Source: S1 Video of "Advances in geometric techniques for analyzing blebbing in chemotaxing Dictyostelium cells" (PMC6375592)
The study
The authors film starved, cAMP-responsive Dictyostelium discoideum cells moving under a slab of agarose, a confined setting, and develop image analysis to locate the actin cortex and the membrane and to measure cell outline geometry.

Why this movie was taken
It is the example recording for two-channel imaging of cortex and membrane. A wild-type (Ax2) cell crawls in a cAMP gradient under 0.5% agarose; the source direction is not marked in the frames. Left panel: LifeAct-GFP, which labels F-actin, including the cortex. Centre: RITC-dextran in the agarose; the cell excludes it and appears as a dark shadow, whose edge gives the membrane position. Right: merge, LifeAct-GFP green and RITC-dextran red. Live spinning-disc confocal; 19 frames, 1.66 s apart, printed clock 0.00 to 29.88 s. Within each time point, exposures were 0.800 s (GFP) and 0.122 s (RITC). Scale bar 10 µm.

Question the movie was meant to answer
Where are the actin cortex and the membrane relative to each other around the cell, and does this change over time as the cell moves?

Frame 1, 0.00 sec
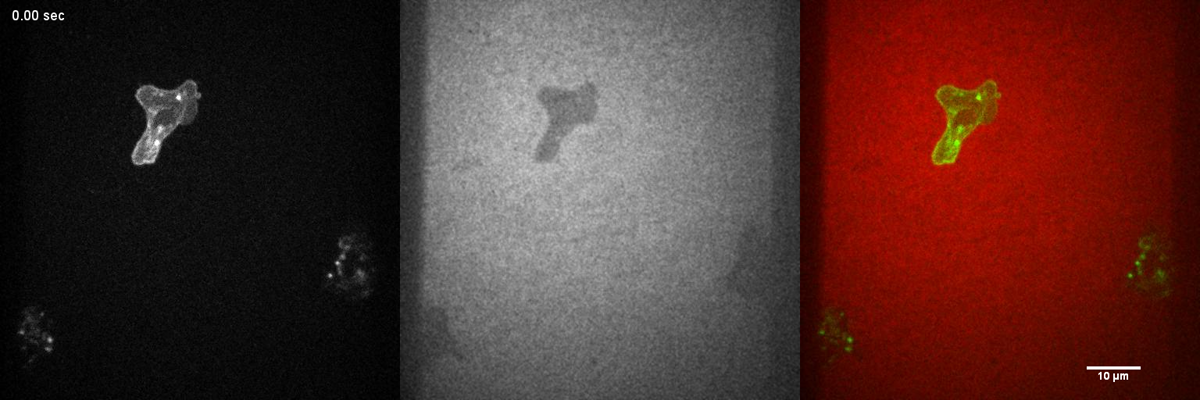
A starved Dictyostelium cell squeezes beneath agarose, using a contractile cortex of F-actin and myosin II tethered to its plasma membrane. Known from other work, such cells advance in two ways: actin polymerisation pushes out pseudopods, or cytoplasmic pressure tears membrane off the cortex and inflates a bleb. Confinement favours blebbing. The bare bleb membrane then assembles a new cortex, while the old one remains briefly as an "actin scar" and is dismantled. LifeAct-GFP reports F-actin and the excluded RITC-dextran marks the membrane, so the experiment asks where the two layers coincide or separate.

The cell already seems to be blebbing. Along most of its outline, including the narrow, actin-rich end that is probably the rear, a LifeAct rim follows the edge of the dextran shadow. On one flank of the broad end, however, a smooth, dim lobe bulges beyond a LifeAct-positive arc, and the shadow includes it. This is probably a fresh bleb filled with cytosol and unbound probe, with the arc as the cortex left behind. A tiny rimmed bud nearby may be another. Bright internal foci could be endocytic or adhesion-related actin. Direction of travel cannot be judged from one frame.

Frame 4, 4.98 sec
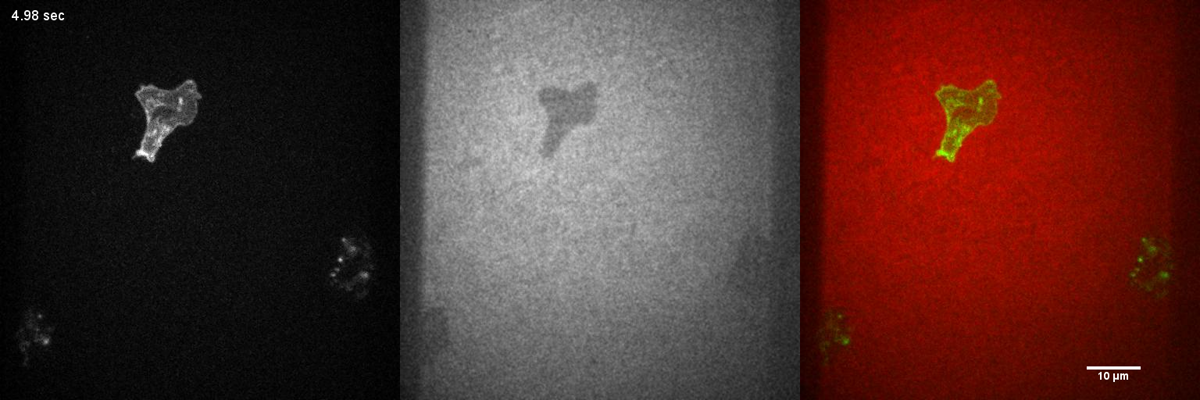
The bleb is healing: its bare membrane builds a new cortex first, and the old one is then dismantled. The dim lobe on the broad end's flank does not enlarge, so expansion was essentially over by the first frame. A LifeAct rim, absent at 0.00 s, lines its whole margin by 1.66 s and stays about equally strong to 4.98 s, at the edge of the dextran shadow, so cortex and membrane coincide there again. The arc behind it is still undiminished at 1.66 s and fades over the next 3 s until little remains, supporting the actin-scar reading. A pseudopod would be expected to carry dense F-actin at its edge from the start; this lobe gained its rim afterwards.

The narrow end draws in by roughly 1 µm, tapers and concentrates F-actin at its tip, leaving a short spike that may be a retraction fibre. This strengthens its identification as the rear. Myosin II contraction there probably pulls it in and helps pressurise the cytoplasm, but myosin is unlabelled.

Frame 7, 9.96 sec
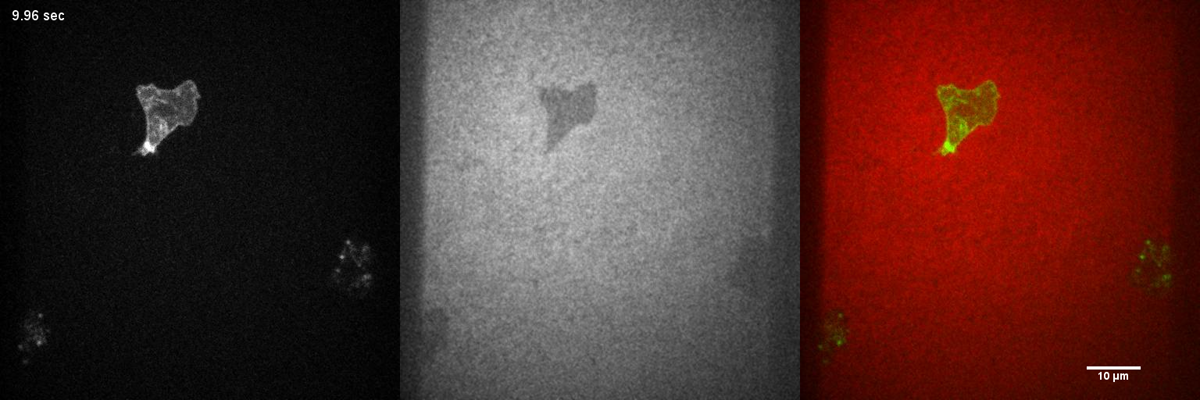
The cell is now pulling in its rear while its front stalls. The narrow end retracts by about another 1 µm in 5 s and tapers, and its F-actin condenses from a band across the tip into a compact, very bright knot with thin fibres trailing behind, probably still stuck to the substrate. The broad end hardly advances, so the cell shortens. Contraction by myosin II, unlabelled here, would explain this compaction and could raise the pressure for a further bleb, but none has appeared.

The healed bleb keeps its size and its continuous LifeAct rim along the dextran edge, as expected if its new cortex now holds the membrane. Cortex and membrane therefore coincide around most of the outline, within resolution; at the tail tip the cell is too thin for its shadow to place the membrane reliably. The bright focus near the lobe disappears by 8.30 s; it may have been a last scar fragment or a short-lived endocytic patch. A LifeAct-poor oval mid-cell is probably the nucleus or a vacuole.

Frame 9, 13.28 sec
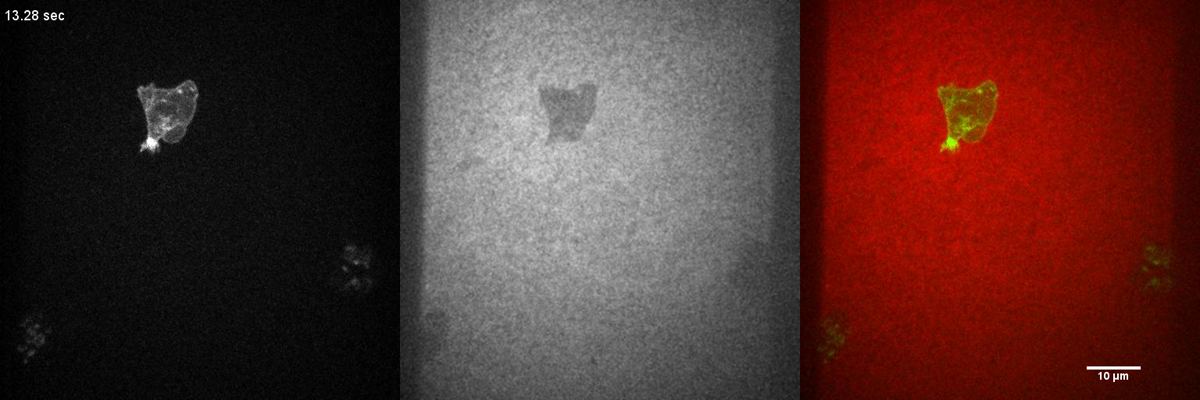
The cell has thrown out a new bleb, this time on the flank between its first, healed bleb and the tail, and probably released some of the pressure built up by rear contraction. At 11.62 s the LifeAct rim there is still unbroken, but the dextran shadow already pokes more than 1 µm past it: membrane has moved ahead of cortex. The poke contains no LifeAct signal, although free probe fills the lobe one frame later, so the GFP exposure probably came first and the membrane detached before the dextran exposure. By 13.28 s a smooth, dim lobe about 5 µm long has filled with cytosol, and the old cortex crosses its neck as a thin arc, the actin scar. So fast an advance, with no dense F-actin driving it, fits pressure better than a pseudopod.

A faint LifeAct rim already lines the lobe, so recortication has probably begun. The poke appears at the concave shoulder where the first bleb meets the tail flank, and the lobe then spreads along the flank toward the tail. In other Dictyostelium work concavity favours blebbing, because membrane tension pulls outward there (PMC5532237).

The tail knot draws in slightly further and its fibres splay. A bleb on this flank does little for forward progress.

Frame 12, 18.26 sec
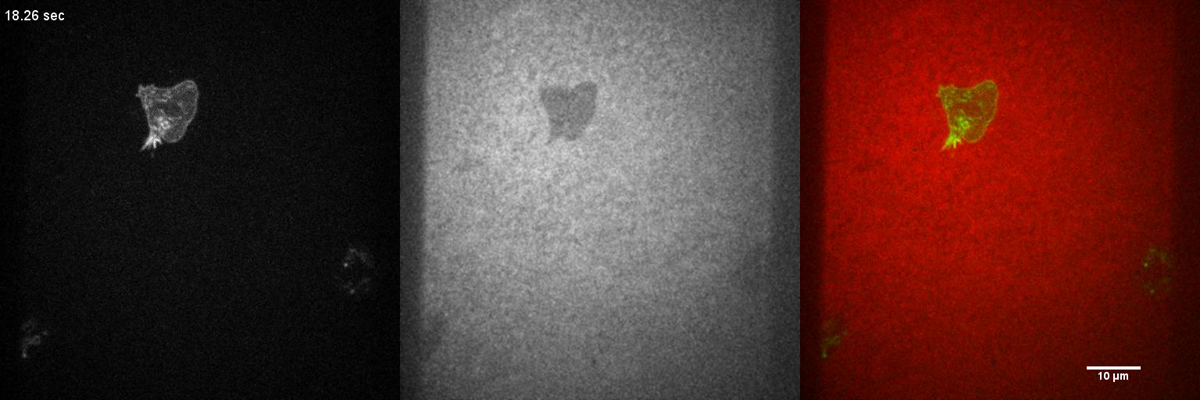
The second bleb is healing the way the first did: the membrane gains a new cortex while the abandoned one is dismantled. The lobe beside the tail stays the same size, so it filled by 13.28 s. Its LifeAct rim becomes firmer and joins the flank cortex, while the scar across its neck fades progressively until no clear arc remains by 18.26 s. Cortex and membrane again coincide along the lobe within resolution, and the rebuilt cortex probably helps stop expansion.

The tail changes differently. Its compact F-actin knot loosens into several spikes and loses brightness more than the rest of the cell, so bleaching alone cannot explain it. The longest spike's tip stays in place while the knot's centre shifts slightly inward, suggesting retraction fibres left anchored to the substrate as the body draws away. Bright puncta sharpen just ahead of the tail; they could be adhesion-related or endocytic actin. The broad end barely advances, so neither bleb has yet led to net forward movement.

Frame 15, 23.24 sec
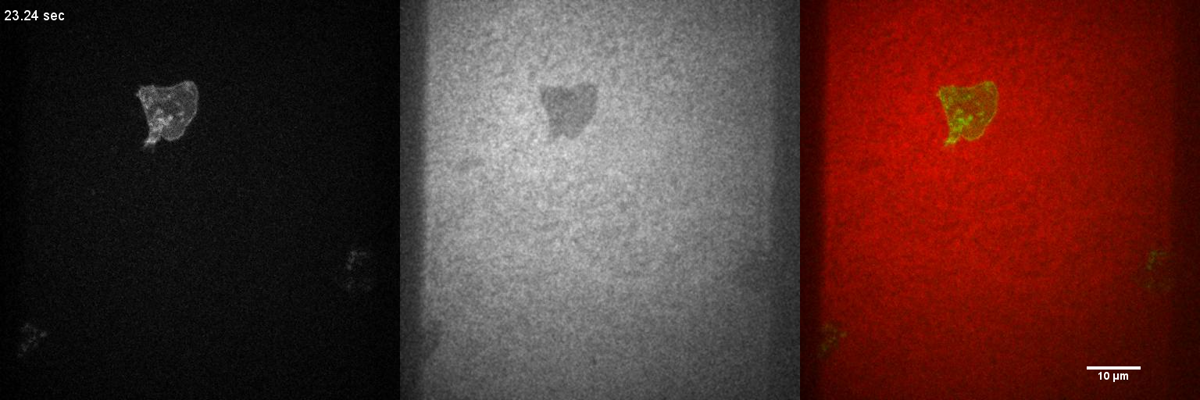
The cell is between blebs, and its second bleb begins to shrink back while F-actin is rearranged inside. No membrane runs ahead of the LifeAct rim in any sampled frame, so cortex and membrane coincide within resolution everywhere except the thin tail, where the shadow is still too weak to judge. The lobe beside the tail keeps its continuous rim, but rim and shadow edge together draw in by about 0.4-0.5 µm, and the lobe loses about a quarter of the area it had added. The first bleb's margin stays put, so this is local retraction and not drift. In other work myosin II activated at the new cortex can retract a bleb (PMC5532237); that is a plausible cause here, but falling pressure would also serve and neither is reported.

The tail keeps losing F-actin. Its several spikes collapse into a smaller, dimmer tuft that pulls in slightly, probably as retraction fibres detach or their filaments disassemble. Overall dimming, probably bleaching, exaggerates this. Just ahead of the tail, the clustered puncta rearrange within seconds into fewer, more scattered patches, some farther into the cell. Such turnover would suit endocytic or basal actin patches, but LifeAct cannot distinguish them. The broad end does not advance.

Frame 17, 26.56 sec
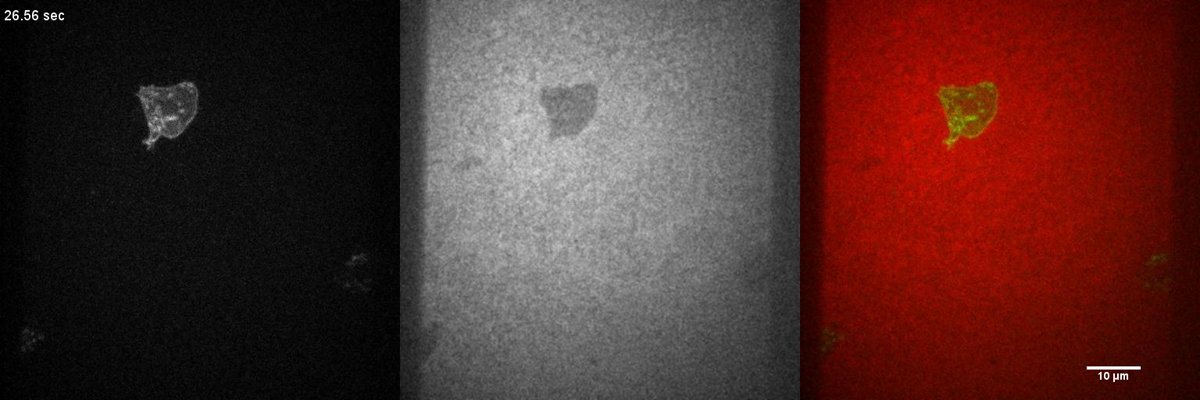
The cell goes on retracting its second bleb, with the new cortex holding the membrane, while F-actin regroups just ahead of the tail. The lobe's LifeAct rim and the dextran edge move in together by about another 0.4 µm, leaving roughly half the area the bleb had added at its peak, and the notch between lobe and tail becomes shallower. The bleb is therefore being drawn back into the flank under an attached cortex; contraction of that cortex is likely, but myosin is unlabelled.

Inside, scattered patches give way to a short bar roughly 3 µm long, apparent by 24.90 s and still present at 26.56 s. The bar lies about 2 µm inward of the second bleb's former neck, and it is probably not a returning scar: the original arc had faded, and no membrane has since moved outward. A basal actin structure or an endocytic cup seen from the side is more plausible, though LifeAct cannot tell them apart.

The tail narrows to a thin neck ending in a small forked tip that barely retracts, as expected of fibres still anchored to the substrate. The broad end does not advance.

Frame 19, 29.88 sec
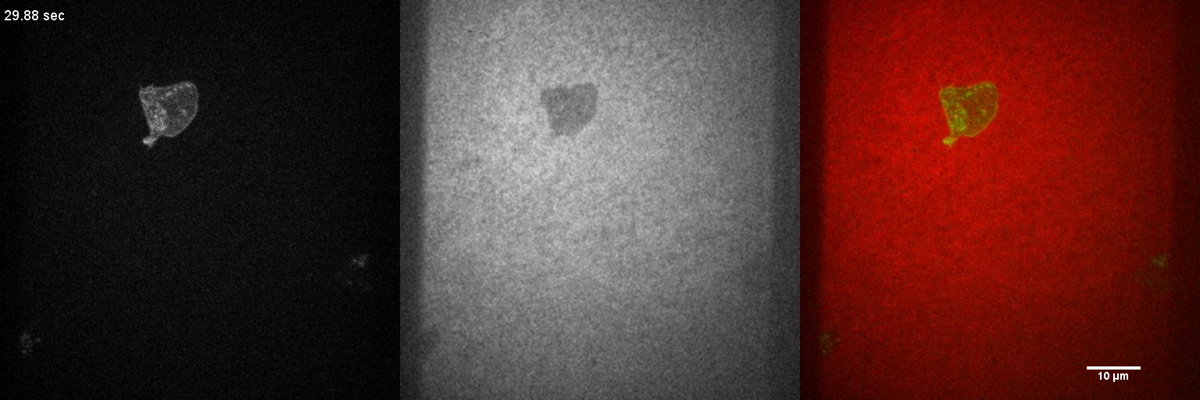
The cell ends the recording still between blebs, drawing the second bleb further in and shifting F-actin to the region just ahead of the tail and along the neighbouring straight flank. The bar is gone by 28.22 s, replaced by an irregular patch about 3 by 5 µm, which becomes more diffuse by 29.88 s. Turnover within a single frame interval makes a lingering bleb scar still less likely. The patch could be basal cortical actin or an endocytic cup seen face-on; LifeAct cannot separate these.

The tail's forked tip gathers into a compact knob while retracting only about half a micrometre, probably as its fibres collapse together on a remaining anchor. The second bleb keeps its rim at the dextran edge but moves in by another 0.2-0.3 µm; it has now lost about 60% of the area it added, and its notch stays shallow.

Over 30 s, cortex and membrane coincide within resolution around most of the cell, separating locally at blebs and rejoining within seconds through recortication. The first bleb then keeps its ground, whereas the second is largely pulled back. The broad end never advances and finishes about 0.4 µm behind its starting position, so its role as the front remains inferred.

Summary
This Dictyostelium cell, confined under agarose, contains its pressurised cytoplasm with an F-actin cortex tethered to the plasma membrane. Where the membrane detaches, cytosol inflates a bleb; a new cortex then forms beneath the bare membrane and the old one, the actin scar, disappears. At 0.00 s the cell already carries one such lobe on its broad end, with a LifeAct arc behind it. The lobe gains a rim by 1.66 s, before the arc dims, and the arc has largely faded by 4.98 s. Meanwhile the narrow end, probably the rear, pulls in and condenses its F-actin into a bright knot by 9.96 s, probably through myosin II, which is unlabelled. A second bleb starts at 11.62 s at the concave shoulder between the first bleb and the tail flank, is about 5 µm long and filled by 13.28 s, and has lost its scar by 18.26 s. From then to 29.88 s it draws back by about 1 µm and loses about 60% of its added area, while the first bleb's margin stays put. No further bleb appears, the tail actin loosens and patches turn over ahead of it. Overall the rear retracts about 4 µm and the broad end does not advance, so the cell shortens and its footprint falls by nearly a fifth.

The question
The movie answers it partly. Around most of the cell, the LifeAct rim lies at the edge of the dextran shadow, so cortex and membrane coincide within resolution. They separate locally at blebs: at 0.00 s on the broad end, and at 11.62 to 13.28 s on the flank beside the tail, where the membrane runs ahead of the old cortex by roughly 2.5 µm once each lobe has filled. New cortex reaches the first bleb's membrane by 1.66 s and faintly lines the second by 13.28 s; the old cortex is gone by about 4.98 s and 18.26 s. The two layers then stay together to 29.88 s, even as the second bleb retracts. A constant gap of a few tenths of a micrometre cannot be judged. The exposures are sequential: the shadow's poke at 11.62 s contains no LifeAct probe, so it probably formed after the GFP exposure, and its size reflects membrane movement between the two. The thin tail is also unresolved because its shadow is too weak.

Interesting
1. Tail F-actin condenses before the second bleb and loosens after it. Contraction may have built pressure that the bleb released. My confidence is low to moderate, from one event. Imaging myosin II with LifeAct over many blebs, and comparing myosin II-null or blebbistatin-treated cells, would test the order and the dependence.

2. The second bleb forms on a flank toward the tail, where it cannot help forward progress much, and is then largely retracted, whereas the first is kept. It starts at the concave shoulder beside the first bleb, as geometry would favour, although in other Dictyostelium work concave flanks of the rear usually do not bleb (PMC5532237). Local geometry or weak membrane-cortex tethering may outweigh the cAMP signal, or the cell may be reorienting. Site and fate are clear; the causes are uncertain. A gradient of known direction, with curvature, a talin marker and myosin II measured at each bleb, would separate these.

3. F-actin patches ahead of the tail rearrange within one or two frame intervals, even while no new bleb forms. They could be endocytic cups or basal actin foci. The turnover is fairly certain, the identity is not. Clathrin or PIP3 markers with TIRF and dextran uptake would distinguish them.

